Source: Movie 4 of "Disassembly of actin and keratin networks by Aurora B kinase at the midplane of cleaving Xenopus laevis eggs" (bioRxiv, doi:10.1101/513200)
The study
The authors use undiluted, actin-intact cytoplasmic extract from Xenopus laevis eggs, plus fixed zygotes, to ask how the bulk cytoplasm is organised before cytokinesis, and what role is played there by the Chromosomal Passenger Complex (CPC) and its kinase subunit AURKB.

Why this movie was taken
It is the drug-treated reaction run in parallel with untreated controls. Extract was sent into interphase with calcium, and 40 µM barasertib, a selective AURKB inhibitor, was added. Beads coated with anti-AURKA antibody serve as microtubule organising centres (MTOCs) that nucleate asters. Green: keratin (labelled anti-keratin IgG). Red: CPC (labelled anti-INCENP IgG). Microtubules are not shown. Single panel, widefield, 20x dry objective, a squash about 20 µm thick between coverslips, at 18-20 °C. Such reactions were typically filmed for about 1 h from soon after warming; the frame interval and scale are not given, and no clock is visible in the two frames supplied.

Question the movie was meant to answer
When AURKB is inhibited, how are keratin and CPC distributed over time, near the MTOCs and in the regions between asters?

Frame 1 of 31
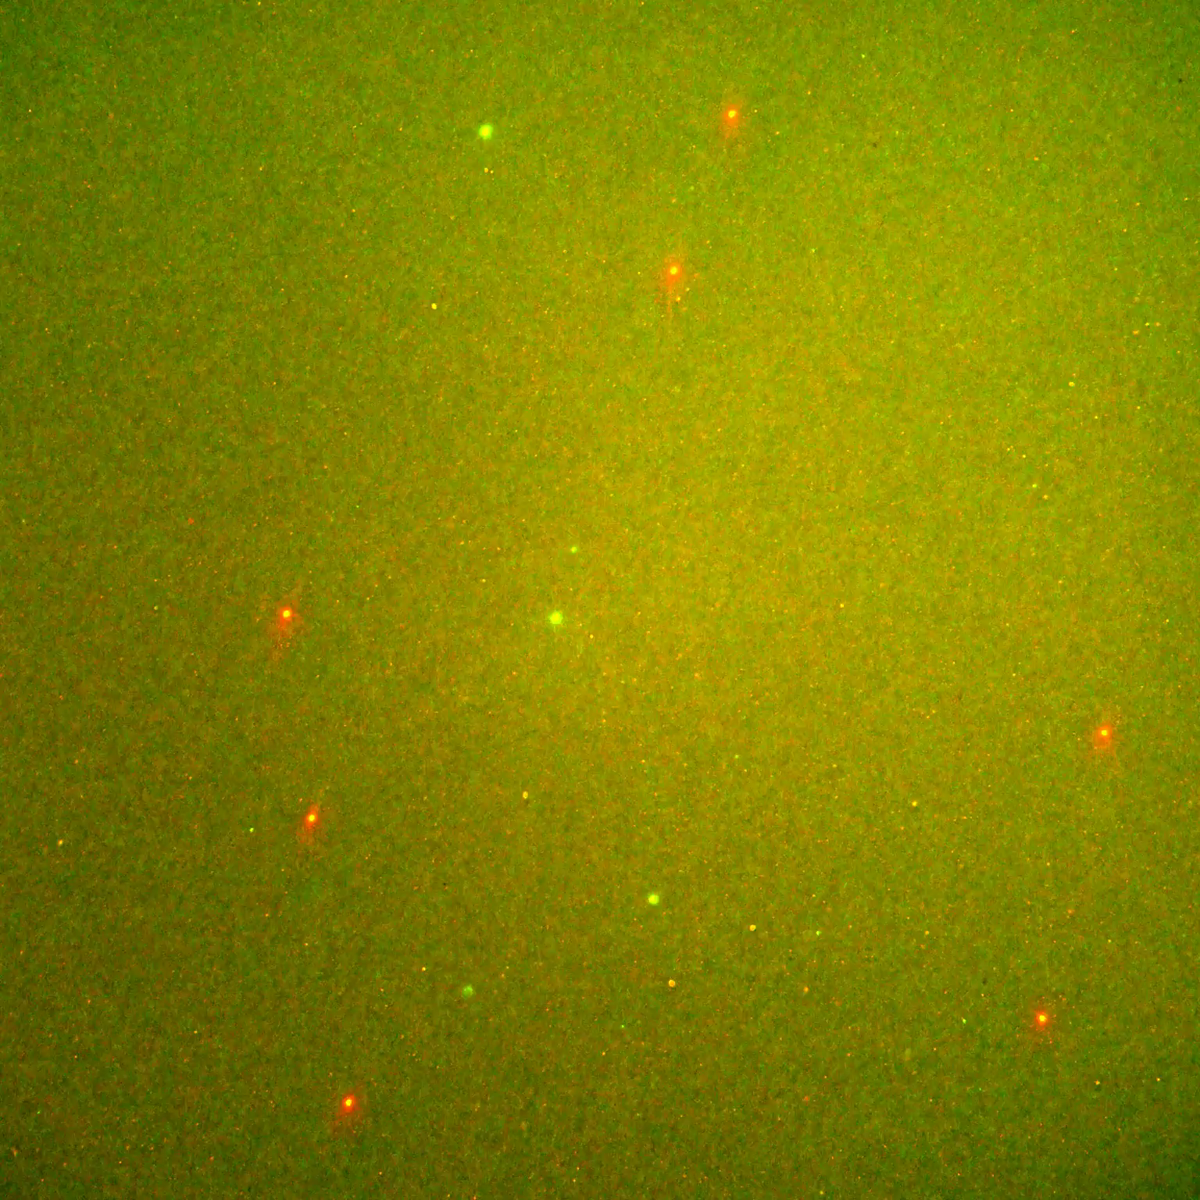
This is egg cytoplasm working without a cell: calcium has released it into interphase, and beads coated with anti-AURKA act as artificial centrosomes from which microtubule asters should grow. In untreated extract, where neighbouring asters meet, their microtubules form antiparallel bundles that recruit CPC, and AURKB activity helps build and maintain this CPC-rich boundary, which in the zygote positions the cleavage furrow. The cytoplasm between and within asters also contains actin and keratin networks, which may couple asters mechanically. Barasertib tests whether CPC can still mark the boundaries without its kinase activity, and whether keratin there is remodelled or left intact.

The reaction is still at an early stage. Seven probable MTOCs carry a compact CPC halo, some with short streaks to one side, probably CPC on the first microtubules, although antibody captured by the beads could contribute to the bright cores. Between them CPC is diffuse and finely speckled, with no lines marking aster boundaries. Keratin is similarly dispersed, with no resolvable network; the few bright keratin-channel spots lacking a CPC halo are probably aggregates. The broad central brightening is mostly uneven illumination, so it should not be read as keratin or CPC enrichment.

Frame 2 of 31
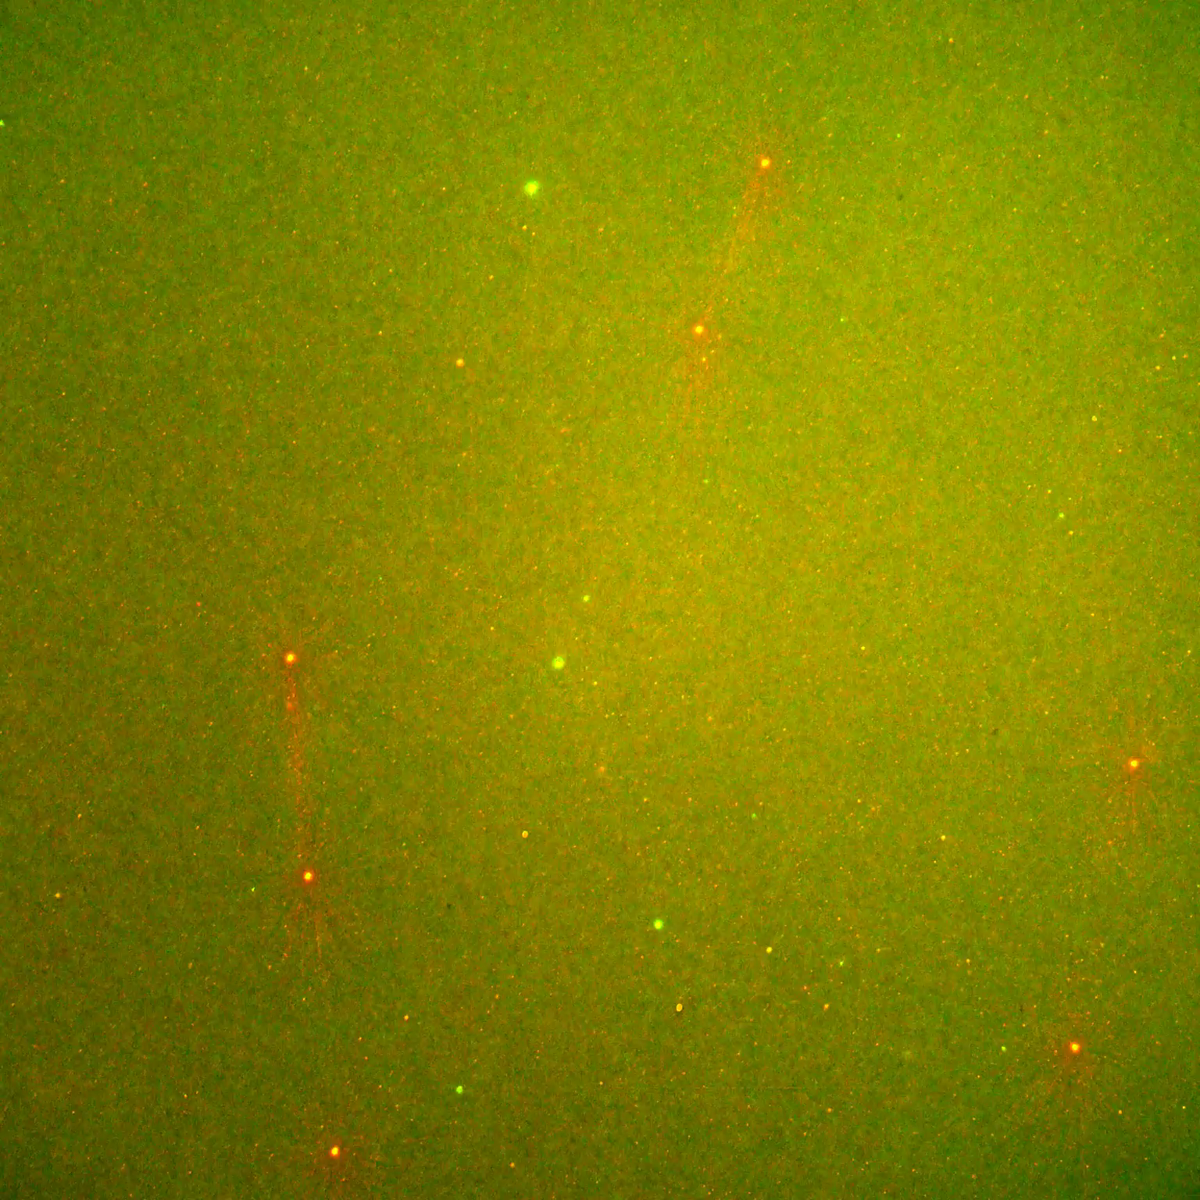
The asters are growing, and CPC is spreading out along what are probably their microtubules. The compact halos have opened into thin rays around several MTOCs. In the two closely spaced pairs, a grainy CPC streak now spans the gap from one MTOC to the other. It runs along the line joining the centres, whereas a boundary would cross it midway, so CPC is probably decorating microtubule bundles that link the asters. Barasertib therefore has not abolished CPC's association with fibres, but it is too early to say whether boundary recruitment has failed.

Both pairs moved apart by 6–7%. The MTOCs and aggregates drift together, but the cytoplasm around the pairs did not stretch along the same axes, and two aggregates lined up much like the left-hand pair came about 6% closer. Drift therefore does not explain the separation; forces on the asters, perhaps dynein pulling or sliding on the linking bundles, probably contribute. In similar extracts, neighbouring MTOCs routinely move apart through dynein and actomyosin [PMC7759381].

Keratin remains dispersed between the linked asters, but it has begun to dip faintly, by up to about a tenth, right beside the left-hand MTOCs.

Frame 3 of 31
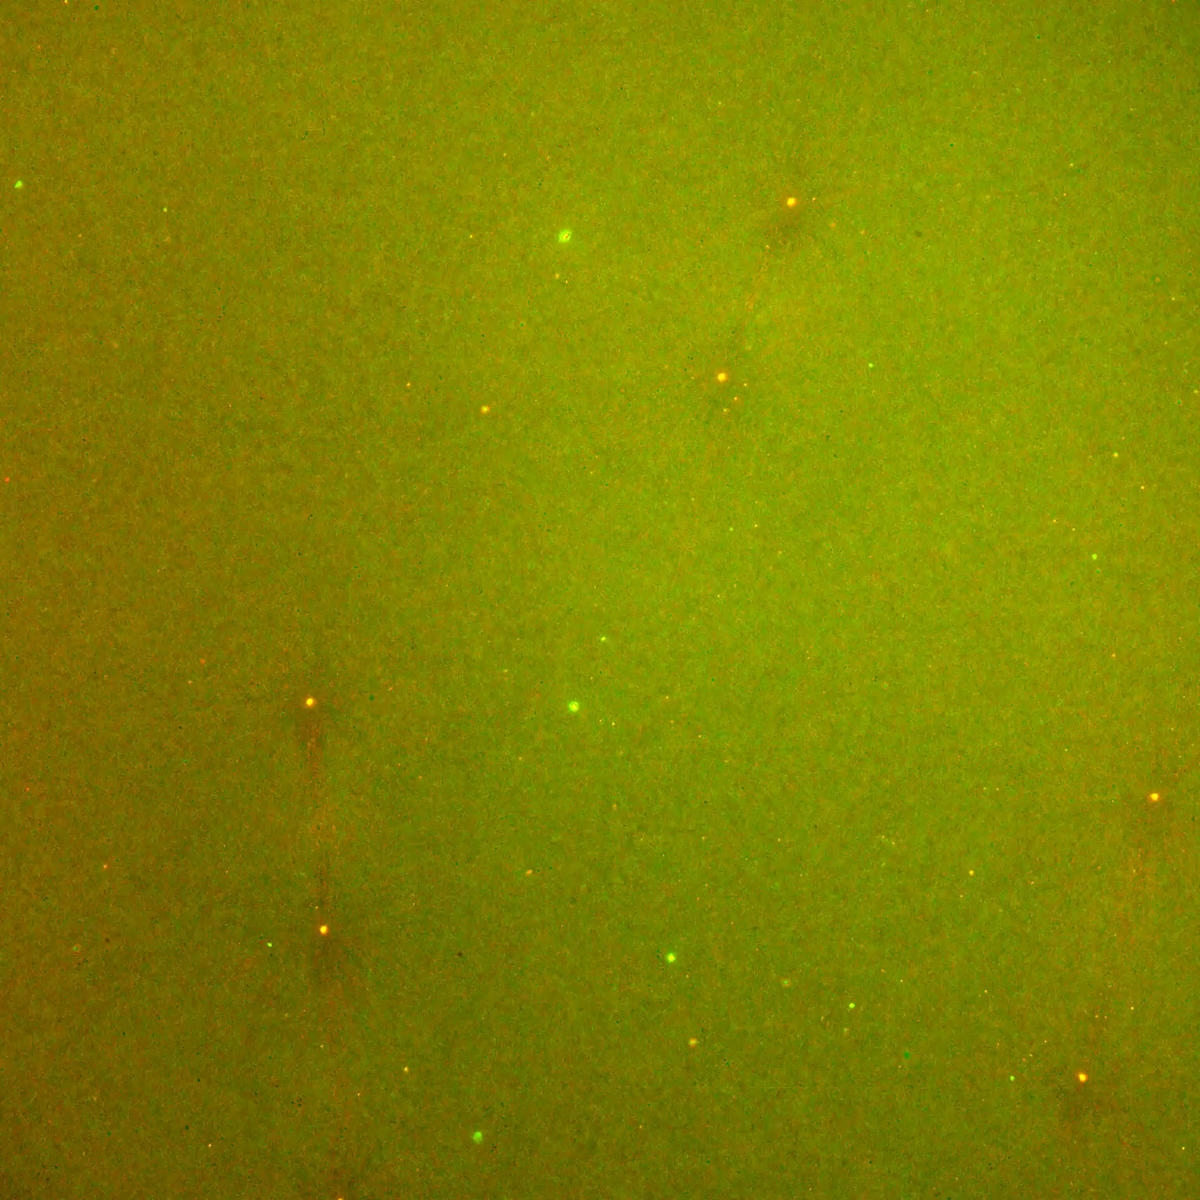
CPC is leaving the aster centres, while keratin thins there. The CPC halos, which stood about 12% above their surroundings, have fallen slightly below them, and the rays and streaks have faded close to the MTOCs, leaving only the bright points at the beads. What remains lies midway: a diffuse CPC cloud, 10–20% above its surroundings, sits between the left-hand MTOCs and between the right-hand ones, with a weaker one near the upper pair's midpoint. Keratin is not enriched with it. A boundary would form here, but the cloud is broad and partly fan-like, not a line. It could be a brief, unsustained recruitment, or CPC still on outer microtubules. The early rays also fade in untreated extract (the paper's Movie 1A), so their loss need not be due to AURKB inhibition. The CPC background flattens abruptly across the field, probably through acquisition or processing, but that would not invert halos locally.

Keratin is about 10% lower in small dusky patches around both left-hand MTOCs, with fainter ones at the other asters. Growing microtubules are probably displacing it locally. The cytoplasm midway between linked asters is not cleared.

Both pairs separate by another 4–5% while the surrounding cytoplasm stretches by less than 1% along their axes, so forces on the asters remain the likelier cause.

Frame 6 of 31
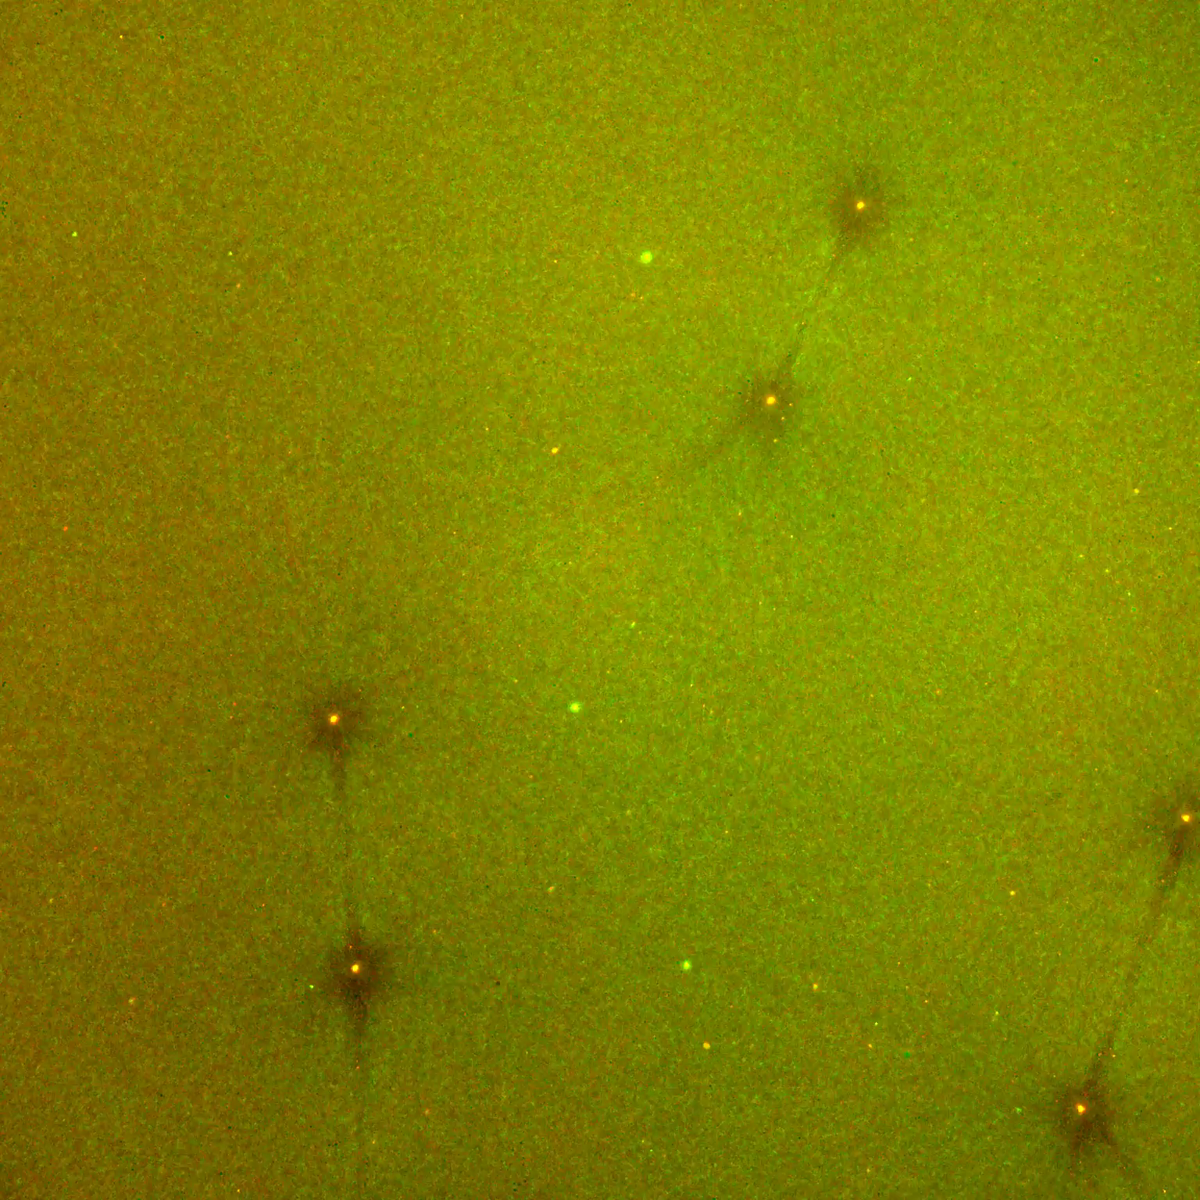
The asters are now excluding keratin. The faint dips beside the MTOCs have steadily deepened into star-shaped clearings around all six asters in view, with narrow depleted tracks reaching along each of the three pair axes, including the more widely spaced right-hand one, and weakening midway. The tracks follow the earlier CPC streaks, so microtubule bundles probably persist there although CPC no longer visibly decorates them. CPC signal is also lower in the clearings, though less than keratin, which suggests crowding by dense microtubules, or by organelles gathered at the aster centres, rather than keratin-specific removal. In similar extract, an organelle-rich zone around MTOCs excludes even a small dextran [PMC7759381].

The diffuse CPC clouds left midway between linked asters have faded without becoming lines, consistent with failed boundary recruitment. Keratin is more coarsely flecked; its fleck contrast rises by about half while that of CPC hardly changes, which fits early filament assembly better than noise.

The left-hand pair opens by another 9% although the cytoplasm around it does not stretch along that axis. The upper pair opens by 14% in cytoplasm that stretches by about 6%. Two aggregates beside the upper pair part as fast as its asters, so nearby cytoplasm may be carried along with them. Flow alone does not account for these movements.

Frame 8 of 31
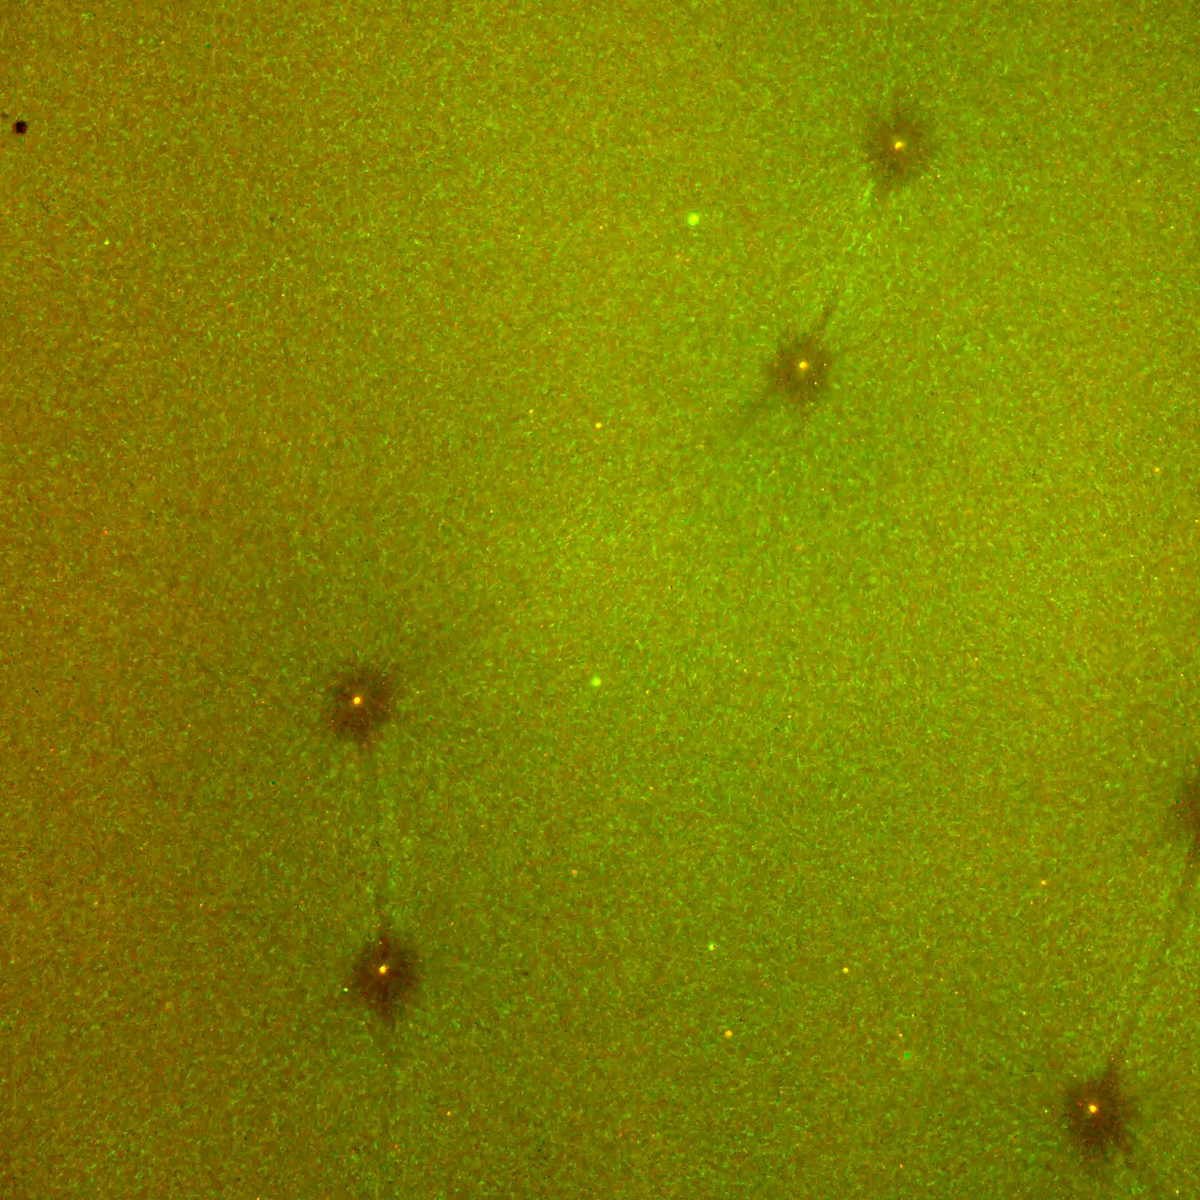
Keratin is assembling into a coarser network, and it now occupies the midzones between linked asters. Its short flecks have become longer and brighter across the field over successive frames, supporting filament or bundle growth over noise. In the upper pair, flecks aligned with the axis joining the asters now fill the middle of the formerly depleted track, leaving a stub at the lower aster. The left-hand pair shows a weaker version. Microtubule bundles, or stretching as the asters part, probably orient this keratin.

No CPC line crosses these midzones, so keratin persists where CPC boundary recruitment has not appeared, consistent with AURKB being needed for both CPC organisation and local keratin disassembly.

Keratin-poor clearings have become rounder and deeper around the MTOCs. The left-hand pair separates by another 8% and the upper pair by 12%, several times more than the cytoplasm around them stretches (about 2–4%), so forces on the asters, perhaps dynein pulling, still appear to drive them apart.

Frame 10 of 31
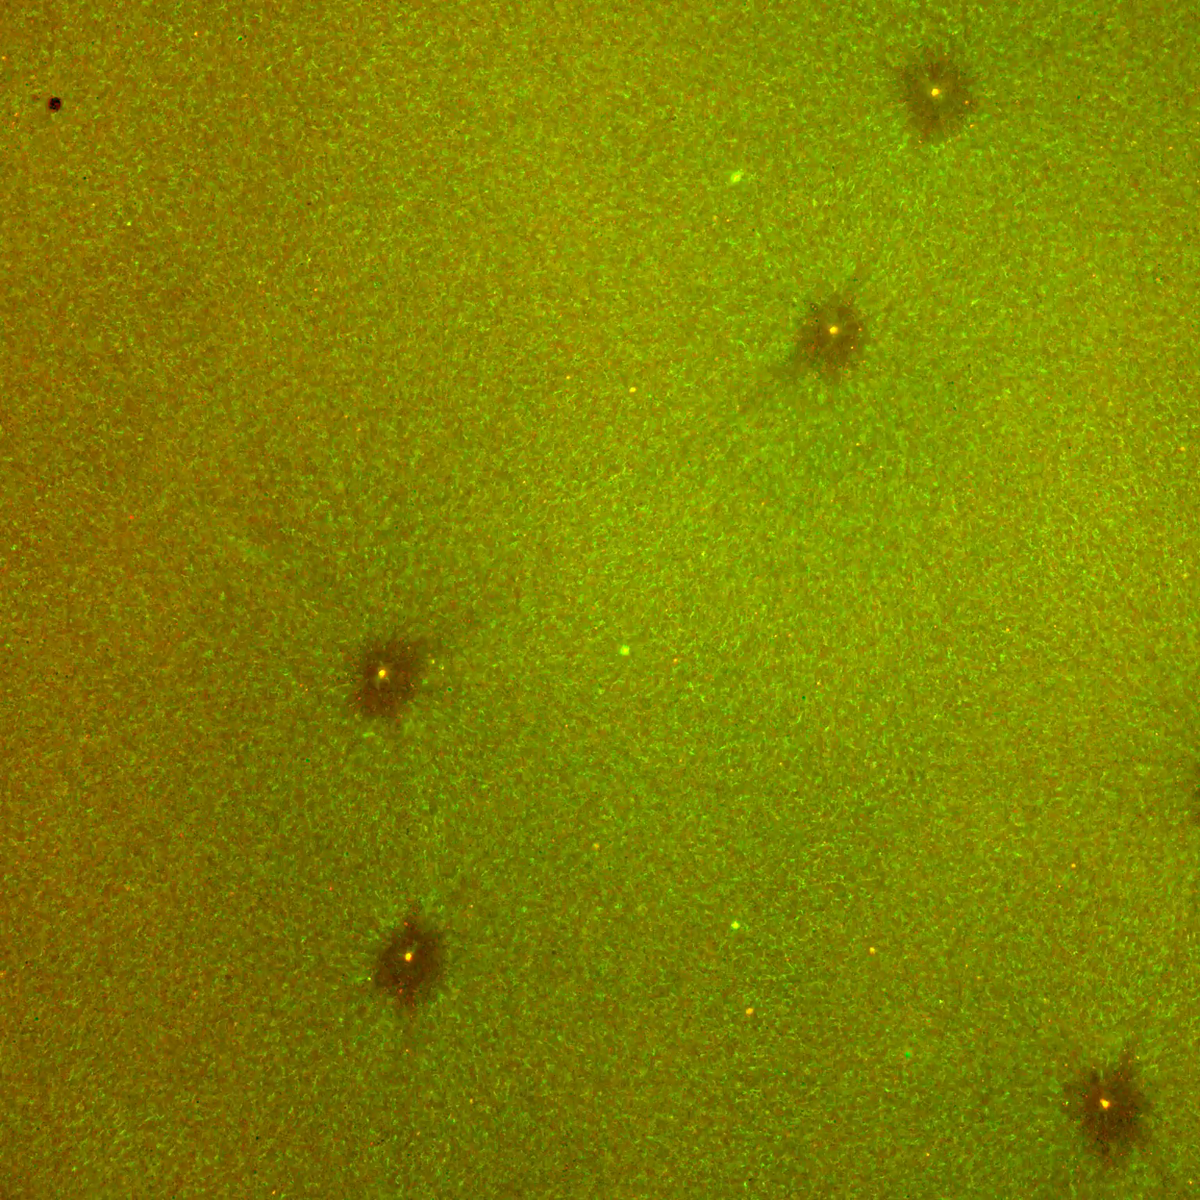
Keratin is still building its network, and it is refilling the last depleted tracks between the asters. Its flecks have become longer and more clearly thread-like across the field. In the upper pair the stub at the lower aster fades first and is now barely visible. The left-hand track has merged with the surrounding keratin, and the right-hand one is no longer distinct. The tight line of aligned keratin in the upper midzone has loosened into a broader weave. The guiding microtubule bundles have probably thinned or splayed, although new filaments could simply be masking them.

The midzones therefore remain keratin-rich, with no CPC line across them, as expected if AURKB activity is needed for local keratin disassembly.

The clearings persist and widen slightly, so exclusion is now mostly confined to the dense aster centres; one streak on the outer side of the upper pair also survives.

Both pairs separate further and outpace nearby aggregates, but the aggregates beside the upper pair also spread appreciably, so stretching flow still contributes.

